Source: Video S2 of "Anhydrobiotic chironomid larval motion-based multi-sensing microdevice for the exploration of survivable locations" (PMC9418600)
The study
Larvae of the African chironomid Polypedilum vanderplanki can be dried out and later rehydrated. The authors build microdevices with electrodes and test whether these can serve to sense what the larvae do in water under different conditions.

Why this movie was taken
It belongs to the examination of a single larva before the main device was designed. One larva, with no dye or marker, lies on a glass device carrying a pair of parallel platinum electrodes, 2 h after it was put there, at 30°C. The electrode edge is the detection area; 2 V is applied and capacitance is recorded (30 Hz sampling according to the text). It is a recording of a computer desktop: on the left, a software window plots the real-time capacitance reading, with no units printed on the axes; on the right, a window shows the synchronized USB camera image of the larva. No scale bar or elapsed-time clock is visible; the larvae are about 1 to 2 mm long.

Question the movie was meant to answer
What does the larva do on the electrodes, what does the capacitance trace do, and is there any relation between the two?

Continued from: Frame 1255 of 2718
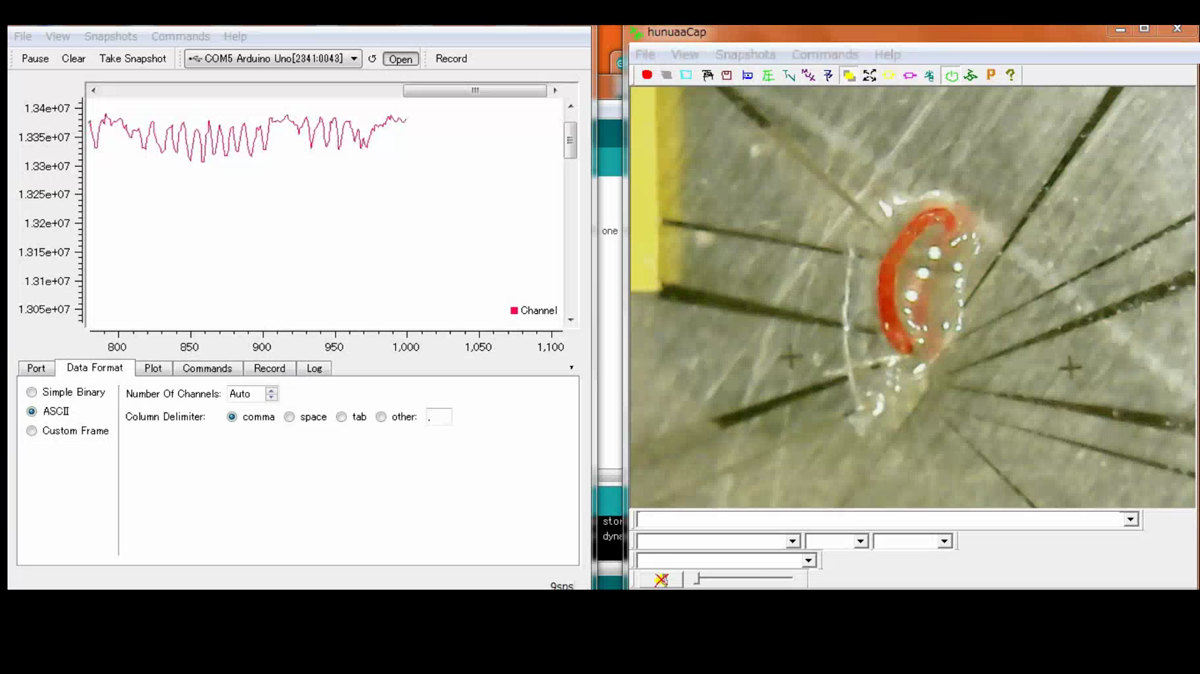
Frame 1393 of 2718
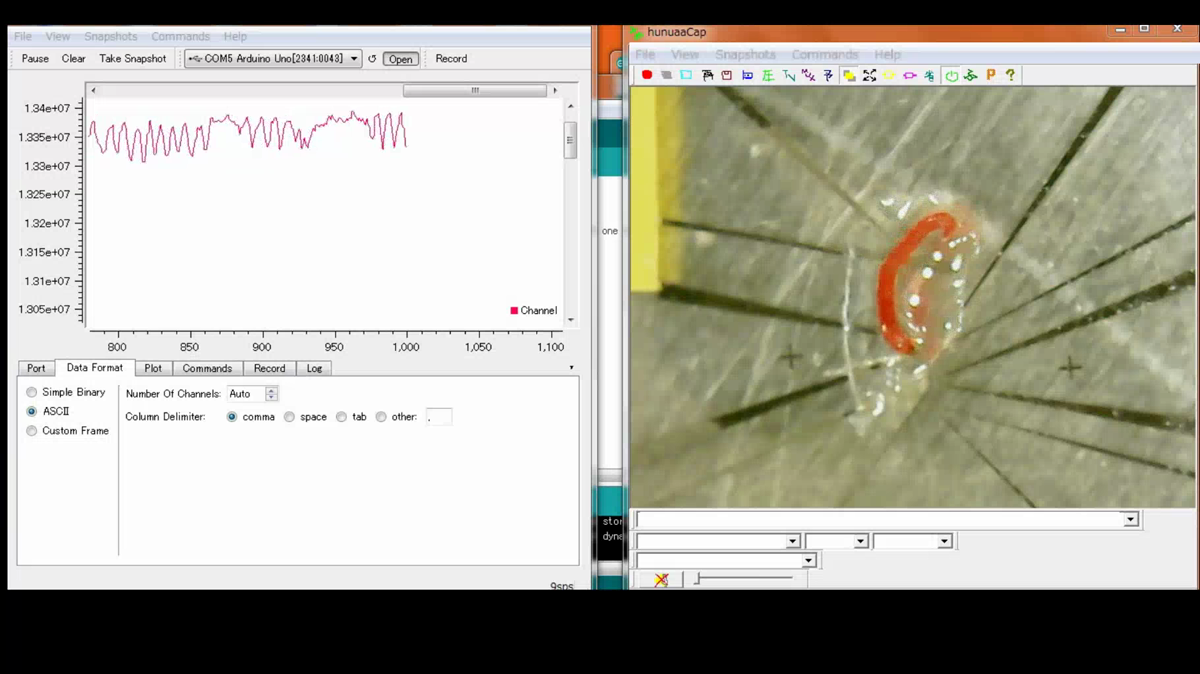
The larva ends its rest and starts another bout of rhythmic flexing, again moving from a held posture into repeated contraction. It keeps the rounded arch for the first 1.5 s or so, while the capacitance reading stays near 1.338–1.339e7 with small ripples. The stretch behind the curled end then swings inward into a more oblique line and back out, and the reading makes its first dip, to about 1.335e7. Three deeper dips to about 1.334e7 follow, 0.8–1.0 s apart, each with one larger inward swing of the same stretch.

This repeats the sequence near frame 1039: arch and plateau, a small first stroke, then full ones. The first change of posture comes together with the first dip, so it is most simply the first cycle of the wave, as the nerve-cord rhythm generator comes back on with growing drive. Between dips the body swings back toward the arch as the reading regains plateau level, so the link between arch and high value holds within the bout. Body-driven water movement may carry part of the signal.

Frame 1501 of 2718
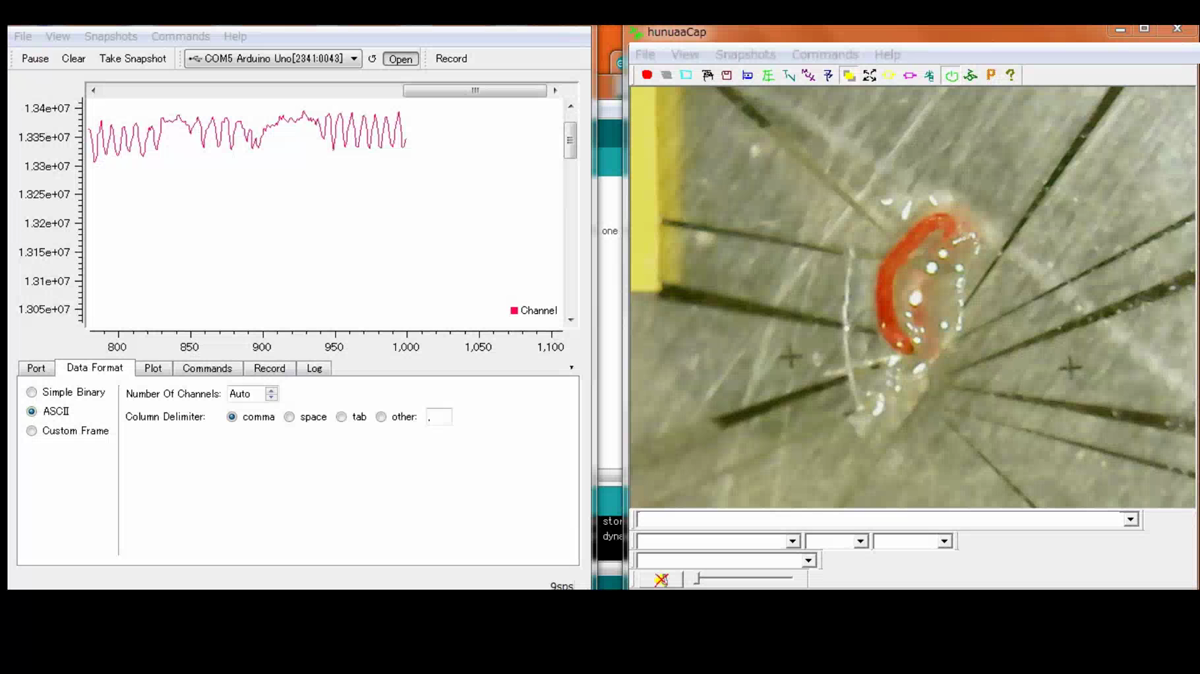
The larva keeps its bout going at an almost constant rate, as if the nerve-cord rhythm generator has settled into a steady drive to the body-wall muscles. About 34 new samples, roughly 3.5 s, carry about four more capacitance swings at 0.8–0.9 s each, between about 1.334e7 and 1.339e7. The bout neither speeds up nor fades, unlike some earlier ones.

The larva stays in place with its end curled, and the stretch behind the hook alternates between a more arched and a more angular outline, once per swing. These two shapes are opposite phases of one wave that still runs toward the hooked end. The arched phase goes with the peaks, which return to the level of the last plateau, and the angular phase with the troughs. The excursion is only about 3–4% of body length, so a small, well-placed movement is enough to modulate the reading. Whether the body or the water it pushes does so is not resolved.

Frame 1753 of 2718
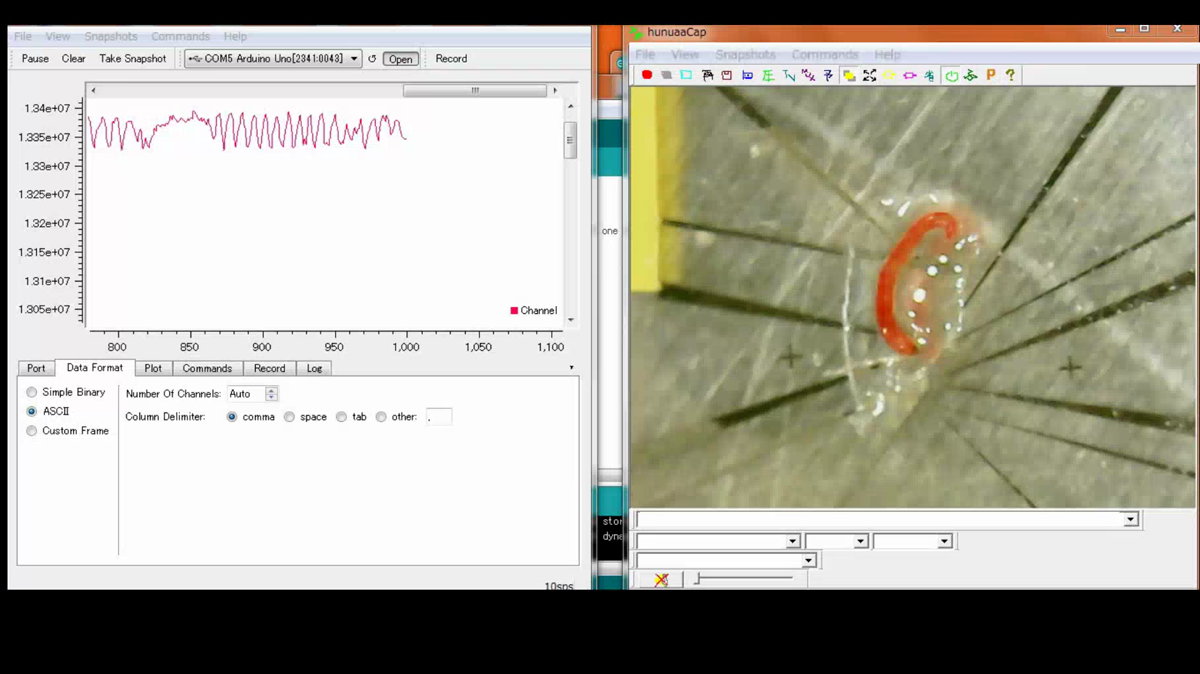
The larva's wave weakens and loses its regularity without giving way to rest, probably because the segmental muscle drive falls. About 77 new samples, roughly 8 s, begin with four more capacitance swings at about 0.8–1.1 s spacing. The swings then turn shallow and ragged for nearly 2 s, mostly between 1.335e7 and 1.337e7. Larger but uneven swings follow at about 1 s each, with peaks recovering to about 1.338e7.

The body shows the same course. The stretch behind the hook swings fully at first, then by less than half as far, staying near the middle of its usual range, and then by about two-thirds as far. The wave still runs toward the hooked end through the weak stretch. Weaker flexing therefore gives shallower swings, and a change in electrode contact is not needed to explain them. With the body near mid-range the reading also lies near mid-range, which fits the link between posture and level. What lowered the drive cannot be seen.

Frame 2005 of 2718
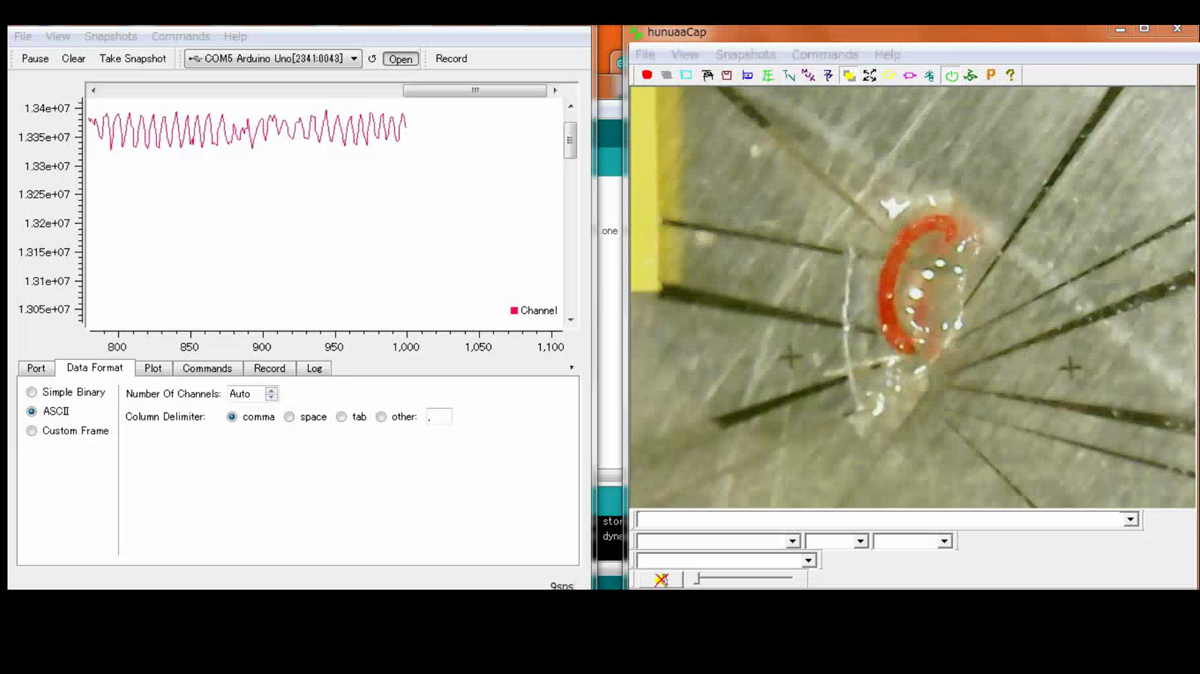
The larva recovers its full wave without first resting, so the ragged stretch was probably a brief lapse in the nerve cord's drive to the body-wall muscles. About 75 new samples, roughly 8 s, carry nine capacitance swings, each matched by one flex. They become even again, first at about 1 s each and then quickening to about 0.8 s, as if the same rhythm generator resumed control and then ran faster. Peaks return to 1.338–1.339e7, with troughs near 1.3345–1.335e7.

The larva stays in place with its end curled, and the stretch behind the hook regains its full inward and outward swing over the first few cycles. Amplitude and regularity recover together in the body and in the reading, so uneven muscle drive fits better than a passing change in electrode contact. The wave again runs toward the hooked end. Body-driven water movement may carry part of the signal.

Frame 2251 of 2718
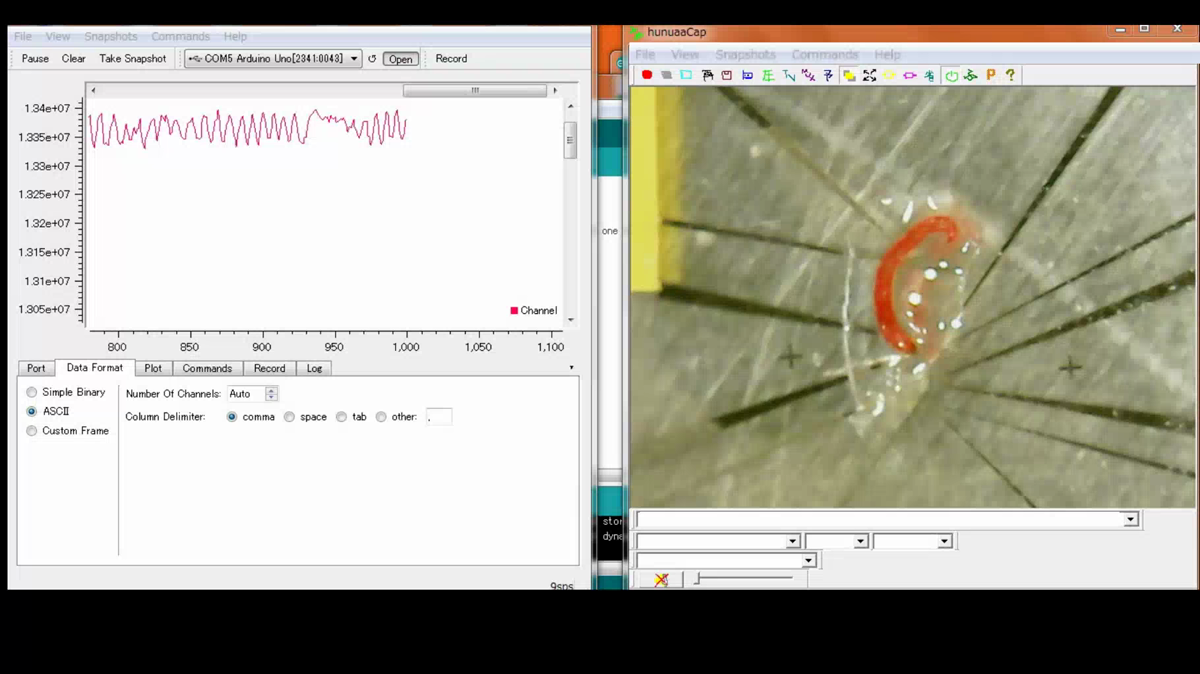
The larva takes another short rest and then builds its rhythm back up, so the nerve-cord rhythm generator probably switches off and is recruited again in steps. About 75 new samples, roughly 8 s, begin with one last full dip. The stretch behind the hook then swings out into a rounded arch and the reading rises to about 1.3395e7, staying high with small ripples for around 2 s. It sags a little, makes two shallow dips, and resumes swings of about 0.6–0.9 s that deepen to 1.3345e7.

The larva holds the rounded C almost still through the plateau, slowly straightening as the reading sags, so the sag fits a gradual change of posture. The first inward flexes are small and come with the shallow dips, and they grow as the dips deepen. As at 1039 and 1393, there is no separate bracing movement, only a wave that starts small. Settling water may add to the slow part of the change.

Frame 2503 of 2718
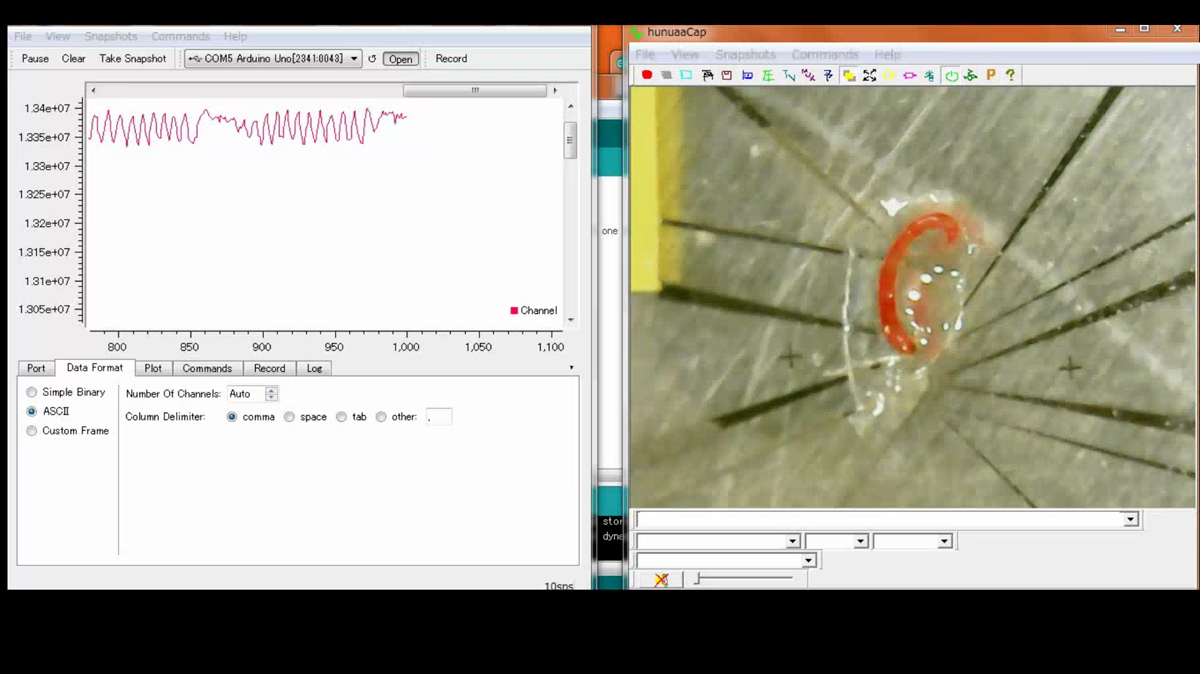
The larva completes another bout and goes back to rest, so its nerve-cord rhythm generator is probably switching off again after a steady run of drive to the body-wall muscles. About 75 new samples, roughly 8 s, carry six even capacitance swings of about 0.85 s each, between about 1.3345e7 and 1.339e7, each with one inward flex as the wave runs toward the hooked end. A last, small flex comes with a shallow dip to about 1.336e7. The reading then stays at its upper level with small ripples for about 2 s.

After that small flex, the stretch behind the curled end swings out and rounds into a smooth C that is held almost still. Ending at the outward limit of the swing has now been seen at several pauses, which suggests the larva relaxes into a preferred held posture. The rounded arch, stillness and a high reading again occur together. The wave shows the arch giving the high reading without stillness, so posture is the better guide to level, although the settled water may itself help set it.

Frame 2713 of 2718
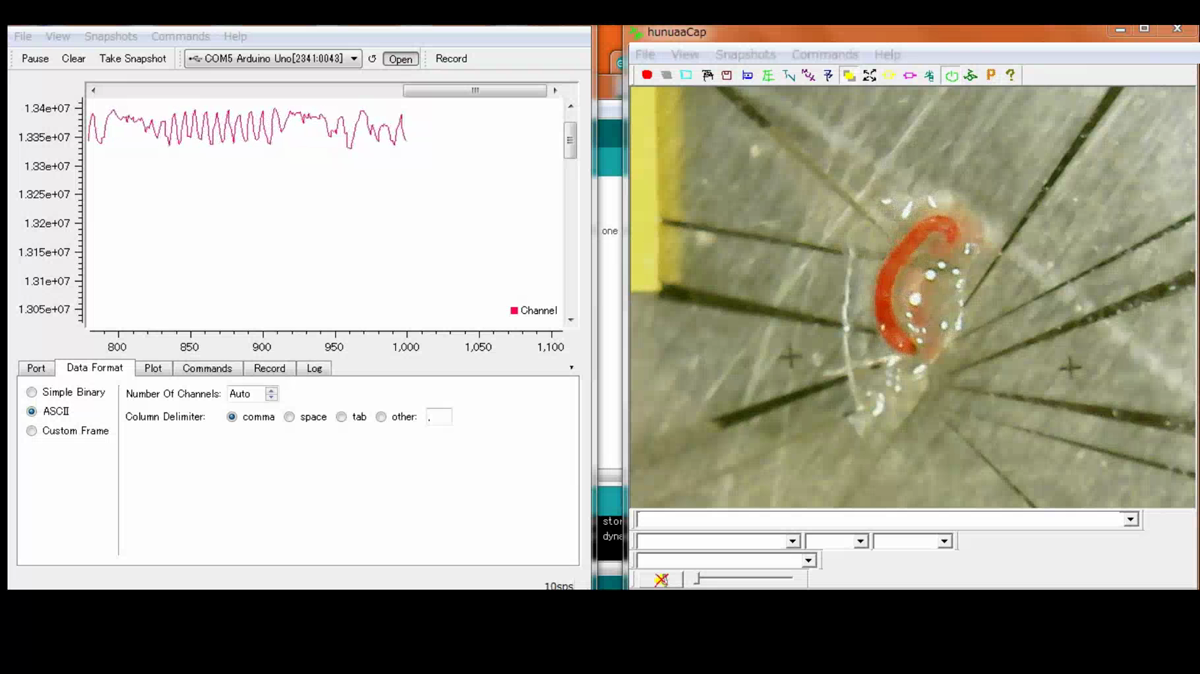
The larva leaves its rest and becomes active again, but this time the nerve-cord drive to the body-wall muscles gives slow, uneven strokes instead of a steady rhythm. About 65 new samples, roughly 7 s, begin with a further 0.7 s or so of high plateau, making this rest nearly 3 s long. Uneven capacitance dips follow, mostly 1–2 s apart; one reaches about 1.3335e7, while others are shallow or stepped.

The larva is rounded at first, then the stretch behind its curled end eases inward with the first dip. The deepest dip comes with by far the largest inward swing of that stretch in this interval, bending the body into a shallow S behind the still-curled end, and the later, smaller dips come with smaller swings. Unequal strokes therefore account for much of the unequal dips, and bending still passes toward the hooked end.

Across the movie the larva stays anchored, and nearly every capacitance dip during a bout has its own inward flex. The reading follows where the stretch behind the hook lies: high when it bows outward, low when it is drawn inward. Body-driven water movement may carry part of that signal.

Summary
The larva is a hydrated, muscular tube. Segmental body-wall muscles, probably driven by a nerve-cord rhythm generator, send a bending wave along it over the electrodes. Bending probably changes electrode contact and the surrounding water, and with them the capacitance.

Over about 90 s the larva stayed in place in a C-shape, and mainly the stretch behind its hooked end moved, by about 3–4% of body length in ordinary cycles. It was still for the first 2 s, then flexed irregularly, and by 10–18 s in regular cycles of about 1.1 s. After a hold near 19–21 s the rhythm resumed, quickened briefly to 0.8–0.9 s and paused at 32–34 s. Near 38 s the hooked end uncurled in the largest movement, then recurled, and the body rested from about 40 to 43 s. A long bout followed, weakened near 54 s and recovered. Rests near 68–70 s and 81–84 s framed a bout of about 0.85 s cycles, and slow, uneven strokes followed to the end.

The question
Largely answered for this larva. It undulates locally, in bouts, without travelling. The wave runs from the less curved end, whose dark tip is probably the head, toward the hooked end. Capacitance swings by about 0.3–0.5% during full bouts, and nearly every dip has its own inward flex: the two rhythms share their period, start and stop together, and correlate at about −0.9, with the camera image trailing the plot by 0.1–0.2 s.

The level follows posture. The reading is high when the stretch behind the hook bows outward, as in the rests at 991, 1255 and 2503 and at each peak, and low when it is drawn inward. The reach at 1177 fits, since it held that stretch inward at a low reading. Stillness alone does not read high: in the first 2 s the body was still but straightened, and the reading was low. Larger flexes tend to give deeper dips, only moderately closely. Camera frames and plot samples come at different rates yet agree on the rhythm, so aliasing is unlikely. No larva-free capacitance trace is shown, and a slow upward drift of the reading is unexplained.

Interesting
1. The cycle shortened from about 1.1 s to 0.8–0.9 s, in body and trace alike. The rhythm generator may be speeding up through arousal, falling oxygen or warming. The trend is clear, the cause is not. Recording with controlled oxygen and temperature would test this.

2. The wave probably runs from head to tail in an anchored larva, as would suit ventilation; chironomids drive a respiratory current through their tubes by undulating (PMC9675818). The direction relative to the hook is clear, head identity and function less so. Higher magnification to identify the head, tracer particles to show the flow, and lowered oxygen would test it.

3. It is unresolved whether the body's distance from the electrode edge or the water it displaces sets the reading, since both move together. Deeper water without a free surface near the body, and a dead larva moved passively through the same arc, would separate them.

